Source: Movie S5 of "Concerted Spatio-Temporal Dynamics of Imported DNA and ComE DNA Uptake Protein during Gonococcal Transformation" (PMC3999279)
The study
The authors use fluorescence microscopy of single living Neisseria gonorrhoeae, a Gram-negative coccus that takes up DNA from its surroundings, to follow DNA import across the outer membrane, and the DNA-binding protein ComE in the periplasm (the space between the two membranes).

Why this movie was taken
It follows ComE itself while cells are exposed to unlabeled 10 kbp transforming DNA, so the DNA is not visible. One of the comE gene copies is fused to mCherry; the strain probably also lacks the minor pilin PilV, as in the related experiment, but this is not restated here. Left: brightfield. Right: mCherry fluorescence, shown in grey (brighter means more ComE-mCherry). The cell is a monococcus (a single coccus); a companion movie shows a diplococcus. Imaged at 37 °C. The caption gives 1 min between frames (20 frames); the time of the first frame relative to DNA addition is not stated, and there is no scale bar.

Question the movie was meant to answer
How is ComE-mCherry distributed in a single coccus exposed to external DNA, and does this change over time?

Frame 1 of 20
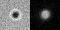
A single gonococcus is taking up, or is about to take up, DNA from its surroundings, and the DNA-binding protein ComE still lies around most of its periphery. In gonococci, type IV pilus machinery is needed to bring DNA through the outer membrane, probably via the PilQ secretin pore. In the periplasm, ComE binds the incoming double-stranded DNA. Bound ComE is thought to stop the DNA sliding back out and so ratchet it inward, before one strand crosses the inner membrane through ComA. Because the 10 kbp DNA is unlabelled here, ComE-mCherry is the only readout: if imported DNA collects ComE at an entry site, an even distribution should give way to a focus.

At this moment ComE-mCherry fills the outline of the coccus almost uniformly, with only a faintly brighter patch to one side of centre. A thin periplasmic shell around so small a cell blurs into a filled disc, so this fits freely distributed periplasmic ComE. The patch could be early clustering on DNA, but it is too weak to separate from noise. Since the time of DNA addition is unknown, this may not be a true pre-DNA state.

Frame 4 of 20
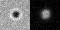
ComE stays spread around the coccus over these three minutes, and no lasting focus forms. The faint patch noted at the start is not held. Instead one edge of the cell is slightly brighter in the second and third frames, by roughly a fifth over the rest in the third, and evens out by the fourth. That could be a brief gathering of ComE that fell apart, or noise and image compression at this scale; it is too weak and short to tell. The small dim spot now inside the cell is no larger than this and cannot be read as a ComE-free region.

A freely diffusing periplasmic protein should mix around so small a cell within seconds, so ComE would stay concentrated only where something holds it, such as DNA trapped in the periplasm. The even signal therefore suggests that most ComE is still unbound, or bound at dispersed sites. Either little DNA has entered yet, or the few ComE molecules on it are hidden by the larger free pool. The whole cell dims by several per cent without any focus forming, so bleaching or focus drift can cause a little dimming without recruitment. The coccus shows no clear growth or constriction.

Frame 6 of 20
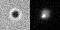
ComE is now gathering at one site at the cell's periphery, probably because DNA has entered the periplasm there and is holding it. A weak focus appears in the first minute. By the next it is far brighter at nearly the same place, while ComE-mCherry over the rest of the coccus dims. Its growth and persistence set it apart from the earlier flicker.

The opposite changes point to recruitment from the existing pool. New synthesis would not drain the rest of the cell, and mCherry matures too slowly to explain a one-minute rise; bleaching could add to the dimming but not build a focus. Diffusing ComE probably binds as more double-stranded DNA comes through, each bound molecule helping block backsliding. A single focus suggests one dominant entry site, though several imported molecules could share it. With the DNA unlabelled, DNA-independent clustering remains possible. The remaining haze shows that some ComE is still dispersed, and the cell body looks unchanged.

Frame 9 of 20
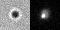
The coccus keeps ComE gathered at the one peripheral site for the next three minutes, so the cluster has become a stable store rather than a passing encounter. The focus stays in place and grows a little fuller, while ComE-mCherry elsewhere fades only slightly. Most of the redistribution was therefore the fast step seen earlier, and recruitment now looks slower, although the focus is bright enough to saturate the display and could hide further gain.

Free ComE would spread away within seconds, so something must still be holding it, most likely double-stranded DNA in the periplasm. A 10 kbp molecule is about 3.4 µm long when stretched, several times a typical coccus's width, so DNA confined to this spot would have to be folded or compacted, perhaps with ComE's help. The focus shows no dispersal that would suggest DNA loss or ComE release during transport through ComA. The remaining haze indicates that some ComE is still outside the cluster.

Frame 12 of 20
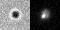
The coccus keeps its ComE cluster at the same peripheral site for three more minutes, and the redistribution has largely levelled off. The focus neither moves nor splits, its brightness stays within the minute-to-minute flicker, and the ComE-mCherry haze over the rest of the cell stops fading. The cluster gives no sign of releasing ComE, although its centre is still bright enough to saturate the display and could hide a small change.

A plateau with some ComE still dispersed suggests that binding and unbinding now roughly balance, perhaps because the binding sites on the held DNA are nearly filled or little new DNA is entering. Individual ComE molecules may still be exchanging with the dispersed pool, which this movie cannot resolve. The gonococcal periplasm is reported to hold at most about 40 kbp of DNA, a limit attributed to the finite binding capacity of ComE (PMC10046745). That would equal about four of these 10 kbp molecules, so the cluster could hold more than one, as a reservoir awaiting slower transport inward. No second focus has appeared, and the cell still shows no constriction.

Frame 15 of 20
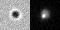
The coccus still holds its ComE cluster at the same peripheral site, now about ten minutes after the cluster first appeared as a weak spot, and no second site has formed. The focus is a few per cent weaker than at its plateau and looks slightly smaller and rounder by the end, while the ComE-mCherry haze over the rest of the cell is essentially unchanged.

If the small loss is real, a little ComE may be leaving the cluster, as would happen if ComA were drawing DNA inward and removing binding sites. The haze should then gain slightly, but that gain would be spread over the whole cell and too small to see. A slight focus drift, or tighter packing of the held DNA, could also make the spot look smaller, and the saturated centre hides part of any change, so release cannot be claimed. Such persistence would fit DNA leaving the periplasm much more slowly than ComE gathered on it. The cell shows no clear growth or constriction, so division is not reshaping the ComE pattern.

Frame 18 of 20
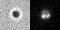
The coccus now gathers ComE at a second peripheral site, probably because a second stretch of DNA there is holding it. The second cluster is absent one minute and bright the next, then persists for another minute, which sets it apart from flicker. It rose about as fast as the first, so ComE had stayed free or exchangeable enough to be recruited within a minute. The earlier plateau therefore did not mean that the cell had run out of available ComE.

The first cluster stays in place but dims by nearly a tenth as the second appears, and the haze over the rest of the cell dims by a similar fraction. The new ComE therefore probably came from both the dispersed pool and the first cluster, whose saturated centre may hide a larger loss. A separate uptake event is the simplest reading. However, in Vibrio cholerae smaller ComEA clusters separate from one large focus and spread through the periplasm (PMC3879209), so part of the DNA held here could also have moved along the periplasm between frames. No bridge or intermediate position is seen to show this. The new cluster is elongated, roughly along the cell's edge, as DNA not yet compacted might be. The cell shows no constriction.

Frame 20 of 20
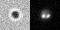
The coccus now holds ComE at two stable peripheral sites, and the younger one gains only slowly after its fast first minute. Over these two minutes the second cluster becomes slightly brighter and fuller and loses its uneven look while staying elongated. Meanwhile ComE-mCherry over the rest of the cell dims by about a tenth. The signal of the whole cell falls much less, so bleaching alone does not explain this, and the dispersed pool is probably still supplying the clusters. The first cluster no longer saturates the display and is now clearly dimmer than at its plateau, by more than a tenth. It has therefore probably given up some ComE, either to the second cluster or because less DNA is held there; a small focus change could add to this.

The two clusters neither merge nor drift together, as expected if each is held by its own stretch of trapped DNA, though one molecule spanning both remains possible. Across the movie, ComE has gone from a nearly even distribution to two foci without cell constriction. This fits ComE being recruited to imported DNA, but the unlabelled DNA leaves that link inferred, and neither cluster has dispersed to show DNA leaving the periplasm.

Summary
The gonococcus is thought to pull double-stranded DNA through its outer membrane with type IV pilus machinery. ComE then binds it in the periplasm and keeps it from sliding back, before ComA passes one strand into the cytoplasm. Times here count from the first frame, not from DNA addition. For the first 3 min, ComE-mCherry was spread around the coccus, with only faint, short-lived unevenness. A weak peripheral focus appeared at about 4 min and was bright by 5 min, while the rest of the cell dimmed, so existing ComE was probably recruited from the dispersed pool. This cluster stayed in place to the end, with little further redistribution from about 8 to 15 min. At about 16 min a second, elongated cluster appeared within one frame interval and then gained slowly. As it formed, both the haze and the first cluster dimmed. The coccus neither constricted nor visibly grew. DNA held at two sites is the likely cause, but the DNA was unlabelled.

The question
ComE-mCherry does change its distribution: it goes from nearly even around the coccus (frames 1–4) to one stable peripheral focus (weak in frame 5, clear from frame 6) and then two (frames 17–20), with some ComE always left dispersed. The dispersed signal falls by roughly 40% over the movie while the whole-cell signal falls by only about 10%, so most of the change is redistribution rather than bleaching. For this one cell, the movie answers the descriptive question clearly. It answers only partly whether external DNA causes the change, because DNA is invisible, its time of addition is unknown and no DNA-free control is shown. Display saturation of the first cluster in frames 6–18 prevents an exact measure of how much ComE moved. The movie ends before either focus disperses, so it does not show whether the redistribution reverses; in the companion diplococcus, two clusters are still present after an hour.

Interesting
First, each cluster rose within about a minute or two, but the two began about 12 min apart. ComE recruitment may be fast and the start of DNA entry the rare, limiting step, as suggested for Campylobacter (PMC10046745). I am moderately sure of the timing, less of the cause. Labelled DNA imaged every few seconds with ComE-mCherry would test it.

Second, the first cluster dimmed by more than a tenth from its plateau, mostly as the second appeared, and the haze dimmed too. In the companion diplococcus, an older cluster also dims while a later one fills. The clusters may therefore compete for a limited pool of ComE, or some DNA may move from one site to the other. I am fairly sure of the dimming, less of the reason, since slight defocus or DNA leaving the periplasm could contribute. Unsaturated intensity measurements, plus photobleaching one focus, would reveal exchange or competition.

Third, the clusters stayed separate, in the same half of the cell, and the second was elongated. DNA may be held near its entry sites, perhaps by peptidoglycan or the uptake machinery, and be less compacted when new. Alternatively, the second cluster may have split from the first, as ComEA clusters do in Vibrio cholerae (PMC3879209). The separation is clear, but the rest is a guess, and one molecule could span both sites. Two-colour DNA and labelled PilQ, at higher resolution and in many cells, would distinguish these.

